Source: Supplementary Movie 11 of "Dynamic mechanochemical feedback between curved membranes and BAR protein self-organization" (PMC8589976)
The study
The authors form a synthetic fluorescent lipid bilayer on a stretchable PDMS sheet, stretch it by 5-8% and slowly release it. The release compresses the bilayer, and excess membrane comes off it as buds or tubes. They then add human Amphiphysin 1, a membrane-binding N-BAR protein, and film these membrane structures. There are no cells in this assay.

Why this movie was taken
Most experiments used Amphiphysin carrying a fluorescent dye; here the protein is unlabelled, at 0.3 µM, and the starting structure of interest is a bud. Only the membrane is visible: the grey signal should be the fluorescent lipid (rhodamine-DPPE, 0.5%, in a DOPC:DOPS:DOPA bilayer in the standard recipe), and the protein cannot be seen. One panel, spinning disk confocal, focused by hand slightly above the bilayer plane. The printed clock runs from 0 to 1050 s over 351 frames, about 3 s apart. The moment of protein injection relative to the clock is not stated. Scale bar 10 µm.

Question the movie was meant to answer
Does a membrane bud change shape when exposed to Amphiphysin without a fluorescent label, and if so how and when?

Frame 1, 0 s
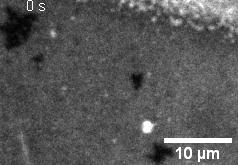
The system is a supported lipid bilayer with no cells: a fluid sheet of neutral DOPC and negatively charged DOPS and DOPA on silicone. Releasing the stretched support shrinks the area beneath the bilayer, and the lipid that no longer fits leaves the plane as buds or tubes. Amphiphysin dimers are crescents whose positively charged concave face binds anionic lipid, while their N-terminal helices wedge into the outer leaflet. From other work, the protein senses curvature at low coverage and, when crowded, scaffolds membrane into tubes tens of nanometres wide. The test is whether unlabelled protein can reshape a micrometre-scale bud, which would argue against the dye causing the effect.

Here the excess membrane is stored compactly: one rounded bud, about 1.7 µm across, stands out because its lipid is stacked above the dimmer flat bilayer. A faint, short spur on one side could be a tubule already starting or a small attached membrane fold; one frame cannot decide. The dark patches are probably gaps in the bilayer, and the bright granular region at the edge is probably piled-up lipid. Because the protein is invisible and its injection time unknown, this frame may not be a protein-free baseline.

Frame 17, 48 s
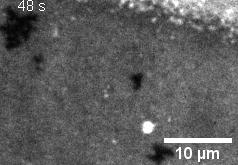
The bud holds its shape over these 48 s: it stays round at about 1.7 µm, and the spur on its side remains short and faint, flickering without growing. A tubule being pulled out steadily should have lengthened, so for now the spur is more likely a small pre-existing fold or protrusion. Either Amphiphysin has not yet reached the bud, or too little is bound to overcome the bending energy and tension that keep it rounded; the lipid signal cannot separate these.

The earlier note omitted that some excess lipid is also stored as a thin tubule, near the field's edge. It swings sideways within seconds and has left view by 48 s, which fits a flexible lipid tube tethered at one end and moved by thermal motion or flow. In other work a dense BAR coat stiffens tubes, so this floppiness suggests little coat, though it does not prove it. The gaps in the bilayer barely change.

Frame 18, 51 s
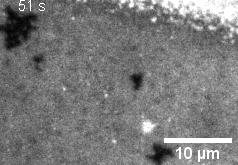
The bud may be starting to lose its smooth shape, but this frame cannot establish that. Within one 3 s interval its crisp, round outline becomes dimmer and ragged, and the spur on its side looks broader and more pointed. In the same step the flat bilayer brightens everywhere and the edges of its gaps sharpen, as expected if the hand-set focus dropped toward the bilayer. The optical section would then cut the bud lower, near its base, where its attachment and the spur lie.

The alternative is that Amphiphysin has bound enough of the bud's anionic lipid to begin drawing its membrane into short, highly curved protrusions. If so, the ragged outline should persist and develop while focus stays steady.

The gaps keep their outlines, so the flat sheet is not visibly tearing or resealing. The faint elongated structure near the largest gap disappears and a small spot shows up elsewhere, probably mobile lipid tubules or vesicles crossing the focal plane.

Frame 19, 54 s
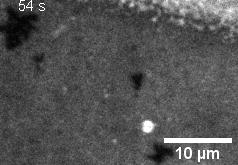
The bud has not been remodelled: it is again a crisp, round body about 1.7 µm across, with only a faint, short spur on its side. Over the same 3 s the flat bilayer dims everywhere and the edges of its gaps soften, so focus has risen back above the sheet. The ragged outline at 51 s was therefore most likely a lower optical cut near the bud's base, not membrane being drawn out by Amphiphysin. Protein may already be bound, but any coat has not yet overcome the tension and bending energy that keep the bud round.

The faint elongated structure beside the largest gap is back, so the earlier note was wrong to say it had disappeared; it is probably a lipid tubule lying above the sheet that was out of focus at 51 s. The small spots dim but keep their places, suggesting tiny lipid deposits or buds attached to the bilayer, not drifting vesicles.

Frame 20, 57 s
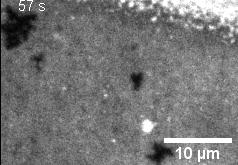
The bud still shows no lasting remodelling: it remains a compact body about 1.7 µm across, but the spur on its side is again more pointed and its outline slightly uneven. The flat bilayer brightens and its gaps sharpen in the same 3 s, so focus has dropped toward the sheet, as at 51 s. Seeing the spur strengthen twice with lower focus supports a small fold or protrusion near the bud's base, though early Amphiphysin-driven protrusion there remains possible. A faint spot beside the bud could be a separate lipid deposit at the sheet's level.

The elongated structure near the largest gap now appears as a short, diffuse patch near one end of its former position. It is probably a flexible tubule cut closer to its attachment or swung to a new angle; shortening cannot be inferred from this section. The gaps keep their overall shapes, so the sheet is neither visibly tearing nor resealing.

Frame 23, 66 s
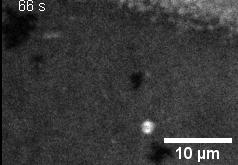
The bud is still an unremodelled, round body, about 1.7-1.8 µm across. Focus has risen in the last 3 s, dimming the sheet and blurring its gaps, so the section probably cuts the bud higher up. Because the bud is no longer too bright to resolve, this is a more trustworthy width than before. Its interior is slightly uneven but not clearly darker than its rim, so whether it is a hollow membrane shell or holds internal lipid stays open. The spur is hardly visible in this higher section, which again fits a feature near the bud's base. Any bound Amphiphysin has not visibly tubulated the bud.

The structure near the largest gap behaves like a flexible lipid tubule. It goes from a compact patch to a short streak, then within 3 s to one about 2.5 µm long lying almost at right angles. Its patch-like form at 57 s was therefore probably orientation or height, not retraction. Such rapid swinging suggests thermal motion or flow acting on a tethered tube, with no sign of the stiffening expected from a dense BAR coat.

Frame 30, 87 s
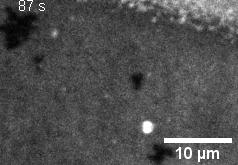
The bud still resists remodelling: it remains a smooth, compact body about 1.8 µm across, with no tubule drawn out of it. Bud and sheet brighten together and the gaps sharpen toward 87 s, so the section has probably moved down; extra lipid flowing into the bud is not needed to explain this. The spur is not obvious in single frames, but averaging over this interval leaves a faint shoulder on the same side of the bud. That fits a small feature fixed near the base and often hidden by the bright body, better than a transient protrusion.

The tubule near the largest gap swings through roughly a right angle within 3 s, then appears as a brighter, shorter streak and finally a spot. A second faint streak, at the edge of the piled-up lipid, also gives way to a spot. Both tubules are probably being cut nearer their attachments, although retraction into small buds is possible. Neither shows clear Amphiphysin-driven stiffening or growth.

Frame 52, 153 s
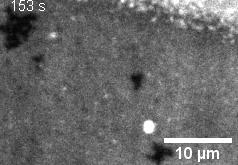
The bud still withstands any Amphiphysin that has reached it, staying round and compact at about 1.7-2 µm with no tubule drawn out through these 66 s. A weak shoulder remains on the spur's side without lengthening. The slight difference in apparent width is too small, on so bright a body, to show lipid uptake. If protein is bound, its coat is not yet dense enough to reshape the bud; equally, protein may not have arrived.

The tubule near the largest gap keeps re-extending. It is a streak at 99 s, compact at 108 s, a streak at a very different angle by 120 s, compact at 132 s and a streak about 1.7 µm long again at 138 s, before looking compact from about 147 to 153 s. Its spot-like form at 87 s was therefore not permanent retraction but a passing orientation or height, and it behaves as soft, tethered membrane. The gaps keep their shapes, so the sheet is neither tearing nor resealing.

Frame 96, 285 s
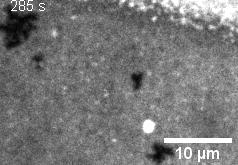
The bud stays in the same state for these 132 s: a round, compact body about 1.8 µm across, with no tubule drawn from it and only a slight shoulder on the spur's side. At close to five minutes, any Amphiphysin on its surface is still not bending it visibly. Sparse binding could leave a bud this large and gently curved intact until the protein is crowded enough to act collectively, but late arrival of protein would look the same.

The tubule near the largest gap is still extending and turning at first: it is a streak up to about 1.7 µm long at 165-168, 192 and 210 s, at different angles. After about 225 s it is mostly a compact blob, with one brief streak near 279 s. Becoming shorter on average while the sheet stays in similar focus suggests slow rounding toward a bud, as membrane tension alone would produce, and its mobility argues against a rigid coat.

The gaps and the small lipid deposits largely keep their places, so the flat sheet shows no clear reorganisation.

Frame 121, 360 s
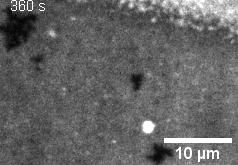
The bud remains essentially unremodelled at six minutes: a compact body about 1.8 µm across, with no tubule drawn out of it. A slight point shows on one side in several frames, including now, but it does not lengthen, so it could be a small protrusion coming and going or no more than a change in the optical section. Any bound Amphiphysin is still too sparse, or too weakly organised, to overcome the tension and bending energy keeping the bud round; late arrival of protein remains possible.

The tubule near the largest gap also stays short, switching between a spot, an upright streak at 348 s and an oblique blob at 360 s. Such quick reorientation suggests a soft, tethered lipid structure without a rigid coat. The sheet dims mainly in the last 12 s while its gaps keep their outlines, which suggests higher focus more than lipid loss or gradual bleaching.

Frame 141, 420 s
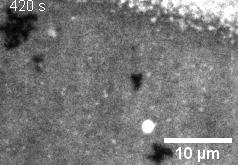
The bud is still a compact body about 1.8 µm across at seven minutes, but a small protrusion shows again on its side. The point is barely visible at 399 s, faint at 411 s and clearest at 420 s, when it extends roughly 0.4 µm from the bud. Its return on about the same side favours a short membrane fold or tubule that moves in and out of the optical section. Amphiphysin could be starting to draw out a narrow neck there, but spurs like this have come and gone since the start, so only sustained lengthening would support that.

The tubule near the largest gap stays short and mobile: a compact spot becomes a faint upright streak at 390 s, then an oblique blob by 420 s. It still behaves like soft, tethered membrane without a stiff coat. The sheet regains brightness and its small deposits become clearer, which supports focus, not lipid loss or bleaching, as the cause of the dimming before 360 s.

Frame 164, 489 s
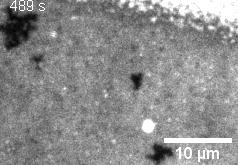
The bud still resists remodelling at just over eight minutes. It stays compact, and the small point seen at 420 s does not grow into a tubule. The point is strong around 435-441 s, weak around 459-471 s, clear again at 477 s and only slight at 489 s, always on about the same side. A short fold or neck fixed at one place, moving in and out of the optical section, would do this, whereas an Amphiphysin scaffold drawing membrane out should lengthen it steadily. Sparse bound protein could still be present without bending the bud.

The tubule near the largest gap stays within about 1 µm and no longer extends into a streak in the sampled moments. That adds modest support for real shortening into a small bud, which could happen through membrane tension alone. The sheet brightens by 489 s while its gaps stay equally sharp, so the cause of the brightening is not clear; the gaps and small lipid deposits otherwise keep their places.

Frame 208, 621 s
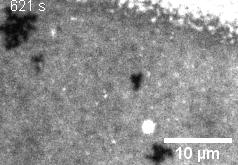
The bud is still holding its shape after more than ten minutes, staying a compact, round body with no tubule drawn from it. It looks slightly wider than at the start, about 1.9 µm or more, but sheet and bud have brightened together and its edge is unmoved relative to the sheet's brightness, so lipid uptake is not indicated. The small point on its side comes and goes over these 132 s and is only slight at 621 s, so nothing shows Amphiphysin pulling membrane out steadily. Any bound protein has not crowded or organised enough to overcome the bud's tension and bending energy; because the protein is unlabelled, a sparse coat and late arrival still look alike.

The short tubule near the largest gap appears as a blob, then a fainter spot from about 534 to 600 s, and finally an upright streak about 1 µm long. It still turns, but it no longer reaches the 2 µm or so of the first minutes, so it has probably shortened while staying soft and tethered. The gaps and most small lipid deposits keep their places, so the flat sheet shows no clear reorganisation.

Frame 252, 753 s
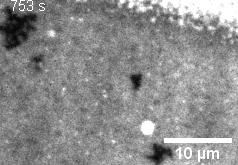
The bud still has not been remodelled at 12.5 minutes: it remains a round, compact body with no tubule growing from it. Its apparent 2 µm width is not growth, because its edge has not moved relative to the sheet's brightness, and its centre has stayed within about 0.15 µm of the same place. The slight point on its side is hard to see at 753 s, yet averaging the last two minutes still leaves a weak shoulder at the same spot as in the first minute. A fixed feature such as a fold or the bud's neck explains that better than a protrusion that vanishes, but it is not lengthening. Any bound protein is still too sparse or too poorly organised to bend a bud this large, or it arrived late; lipid signal alone cannot tell which.

The short tubule near the largest gap keeps reorienting, from an upright streak to a sideways blob by 666 s, upright again around 687-708 s, then a compact blob at 753 s. That supports soft, tethered membrane without a rigid coat. The gaps keep their places and overall shapes, so the flat sheet shows no clear reorganisation.

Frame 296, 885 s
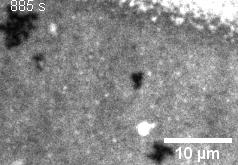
The bud is now being remodelled: a thin protrusion has grown from its side, at the place where the weak shoulder has sat since the start. The outline is nearly smooth at 819 s, angular around 840 s, beaked from about 846 s, and by 885 s it carries a narrow stalk about 0.8 µm long. Growth continues while focus stays roughly steady, so a change of section alone is unlikely.

The rounded body creeps about 0.25 µm from its long-held place by about 840 s and is about 0.65 µm away by 885 s, moving away from the stalk, while the stalk's tip lies near the bud's former edge. This suggests that the stalk is the bud's neck, still attached to the sheet and lengthening as it pushes the body aside. Amphiphysin has probably become crowded enough on this highly curved region to scaffold a tube, while the gently curved body keeps its size.

The tubule near the largest gap remains short and mobile, and the gaps hold their shapes. At the field's edge, where a thin tubule was seen in the first 45 s, a bulky lipid structure swings in several times from about 780 s. Other excess membrane may therefore also be changing, though most of this structure lies out of view.

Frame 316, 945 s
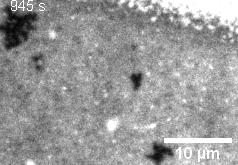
The bud's neck is now elongating into a long, thin membrane tube, carrying the rounded body away from its attachment. The outer end of the stalk stays fixed relative to the nearby gaps while the body recedes from about 1.8 µm to about 6 µm away, at roughly 0.07 µm/s. This strongly supports the lengthening-neck reading at 885 s. Probably Amphiphysin, crowded on the highly curved neck, extends its scaffold by drawing lipid from the body, the sheet or both. In other work, amphiphysin assembles cooperatively on membrane tubes about 30 nm wide [PMC4614383]. A long quiet period followed by growth fits this if protein was present early, which the lipid signal cannot show.

The body dims at 933 s and stays dimmer than before, but when sharp it is about 1.6-1.9 µm wide, close to its starting size. A higher position in the optical section explains the dimming without any loss of lipid, and a 30 nm tube of this length would need little of its area.

The tube is visibly continuous and bowed at 915 s; later breaks near the body probably mean it rises out of focus, although scission cannot be excluded at 945 s. Its bending suggests a flexible tube, perhaps incompletely coated.

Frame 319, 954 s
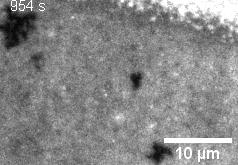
The rounded body is probably lifting away from the sheet on its lengthening tube rather than being consumed by it. It fades from bright to almost invisible between 945 and 951 s while the gaps stay fairly sharp, then a faint patch returns by 954 s as the sheet dims and blurs with what looks like higher focus. Amphiphysin could hardly convert so large a body into thin tube in 6 s, and the patch's return argues against loss. That patch lies slightly nearer the attachment than the body did at 945 s, about 5 µm away, as expected if the tube tilts upward.

Only a short stub of tube, under about 1 µm, stays visible at the fixed end, so most of it has probably risen out of the section. Scission remains possible, though the body staying nearby fits a tether. The gaps keep their shapes.

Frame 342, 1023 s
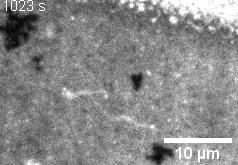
The bud's neck keeps elongating, and the lipid is now displayed as a long, flexible tube ending in the rounded body. The attached end stays put while the body recedes from about 5 µm away at 954 s to roughly 12.5 µm by 1011 s. At 1011 s a faint, curved tube, about 15 µm along its visible path, links the two almost continuously, so the scission I left open at 954 s had not happened.

The body alternates between diffuse and sharp as it moves through the optical section, supporting the earlier lifting explanation. When sharp it is about 1.4-1.6 µm wide, below its original 1.75 µm, so it may now be feeding the tube, although section height could contribute. By 1023 s only an irregular bright patch remains near its last position, joined to a tube segment. Either the body is being drawn into tube or it has left focus again.

Sustained growth with large bends fits Amphiphysin scaffolding a still-flexible, perhaps incompletely coated tube. The short structure near the largest gap, which had kept mostly within about 0.5 µm of one place for minutes, now wanders 1-2 µm from it after about 987 s, so it may also be on a lengthening tether. The gaps in the flat sheet remain stable.

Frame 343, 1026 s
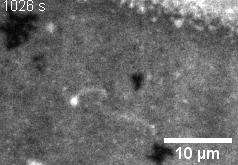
The rounded body has not been drawn into tube: it is back as a compact, bright sphere about 1.3 µm across, still joined to the tube. The sheet dims and its gaps blur over these 3 s, so focus has risen and the body now lies in the section above the sheet. Its irregular look at 1023 s was therefore mostly a lower cut, and the small spot that stays behind beside it is probably a separate lipid deposit on the sheet. The body's narrower width still allows some lipid loss to the tube, but section height could explain that too.

The tube arches away from the body and bends back toward its fixed attachment, about 12 µm away in a straight line. The body moves about 1 µm and slightly closer, which reflects swinging or bending, not retraction. Any Amphiphysin coat therefore still leaves the tube flexible.

The short tubule near the largest gap becomes a more compact spot at higher focus, so it also stands above the sheet.

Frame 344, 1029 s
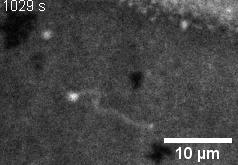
The lengthened neck is a soft, intact tube standing above the sheet: at 1029 s it can be traced almost without a break from the rounded body, through a sharp bend, to its fixed attachment. The sheet dims as focus rises further while the tube becomes easier to follow, so the break in its middle at 1026 s was not scission. The bend shifts within 3 s, suggesting that any Amphiphysin coat still permits thermal motion or flow to flex it.

The tube's visible path is about 14-15 µm, near the 1011 s estimate, and the body stays about 12 µm from the attachment. Elongation may therefore be slowing, although slack in height is not measured.

The body is now only about 1.2 µm wide, against about 1.75 µm at 66-72 s, when the sheet was similarly dim and the bud was also not too bright to measure. That strengthens the case that it is feeding lipid to the tube, though a section through one side of the sphere would also look narrow. The tubule near the largest gap and a lipid spot beside the piled-up lipid each move roughly 1 µm and stay bright at higher focus, as expected for mobile, raised membrane.

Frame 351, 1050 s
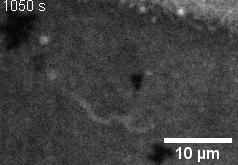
The neck keeps elongating to the end of the movie, drawing the excess membrane into a tube about 20 µm long that still carries the remnant of the bud. The body's straight-line distance from the fixed attachment rises from about 12 µm to about 18 µm at 1044 s, then is about 16.5 µm. Since 18 µm exceeds the whole path traced at 1029 s, my suggestion that elongation was slowing now looks wrong, unless hidden slack was being straightened.

The tube's bends change every 3 s, so any Amphiphysin coat still leaves it flexible. The body tapers into the tube at 1032 s, rounds up by 1038 s, then fades, recovers and fades again as it crosses the section. It stays at about 1.0-1.3 µm wide in every one of these frames, clearly below its original width, so it has probably lost lipid to the tube but is not consumed. The final break beside it is probably tube out of focus, given the continuity at 1047 s.

The structure near the largest gap stays a bright spot about 1.5 µm from where it sat earlier, so other excess membrane is mobile too, while the gaps in the sheet stay stable. The bud's late reshaping supports unlabelled Amphiphysin tubulating buds without a dye, although the invisible protein and lack of a protein-free control here leave that inferred.

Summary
Compressing the supported bilayer forces excess lipid out of plane, here into a bud about 1.75 µm wide and a few thin tubules. Amphiphysin, invisible here, binds anionic lipid; in other work it assembles cooperatively into tubes about 30 nm wide [PMC4614383]. From 0 to about 820 s the bud stayed round, in place and unchanged in size. A weak point on one side flickered but stayed at one site. The bud became angular around 840 s and beaked from about 846 s, and had a 0.8 µm stalk by 885 s, growing from that site. The stalk's outer end stayed fixed while the body receded, so the bud's neck was probably elongating. The body was about 6 µm away by 945 s, at roughly 0.07 µm/s, and the tube was about 20 µm long by 1044-1050 s, averaging about 0.1 µm/s. It remained flexible, and apparent breaks mostly reflected membrane leaving focus. A narrower body, about 1.0-1.3 µm, remained at its end. The sheet's gaps stayed stable, but other excess lipid also moved more late on.

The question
Yes, the bud changes shape: after about 14 minutes of clock time it grows one long, flexible tube, apparently from its neck, while its body is carried away. The shape change is clear: 0, 66 and 420 s show the compact bud, 840-885 s the onset, 945 s the separated body and stalk, and 1011, 1029 and 1047 s the nearly continuous tube. The causal answer is only partial. It supports unlabelled Amphiphysin tubulating buds, so the dye need not be responsible. However, protein is unseen, injection time is unknown, and this movie has no protein-free control. The study's protein-free Movie 3 helps: there, short tubes round up into buds that are still compact at 1495 s, the opposite direction of change. Complete conversion of the bud into tube is not shown.

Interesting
1. The tube appears to grow from one site, where a weak shoulder was present from the first minute, so this is probably the neck. High curvature there may nucleate the scaffold after a lag. The study's simulation in Movie 12 shows the same shape, with protein coverage and order concentrated on the tube. Fairly confident about the site, less about the mechanism. Test: image sparsely labelled protein with known injection time, varying concentration and neck width; look for enrichment before elongation.

2. The body narrows from about 1.75 to 1.0-1.3 µm as the tube reaches about 20 µm. If both widths are true diameters, the body has lost about 5 µm² of membrane, more than the roughly 2 µm² a 30 nm tube needs, so it could supply the tube; it must also lose water. The sheet may contribute or take up lipid. Moderate to low confidence, because tube width is unresolved and an off-centre section looks narrow. Test: photobleach the sheet or bud separately, take z-stacks, measure tube width by electron microscopy, and load the bud with a soluble dye.

3. The tubule near the largest gap reached over 2 µm early, became mostly compact after about 225 s, then wandered 1-2 µm from its place after about 987 s. Shortening needs only tension, since tubes round up without protein in Movie 3. The late wandering may mean a thin tether is lengthening there too. Confident about the motion, unsure of its cause. Test: compare many structures' protein density and growth at controlled stretch and fixed focus.

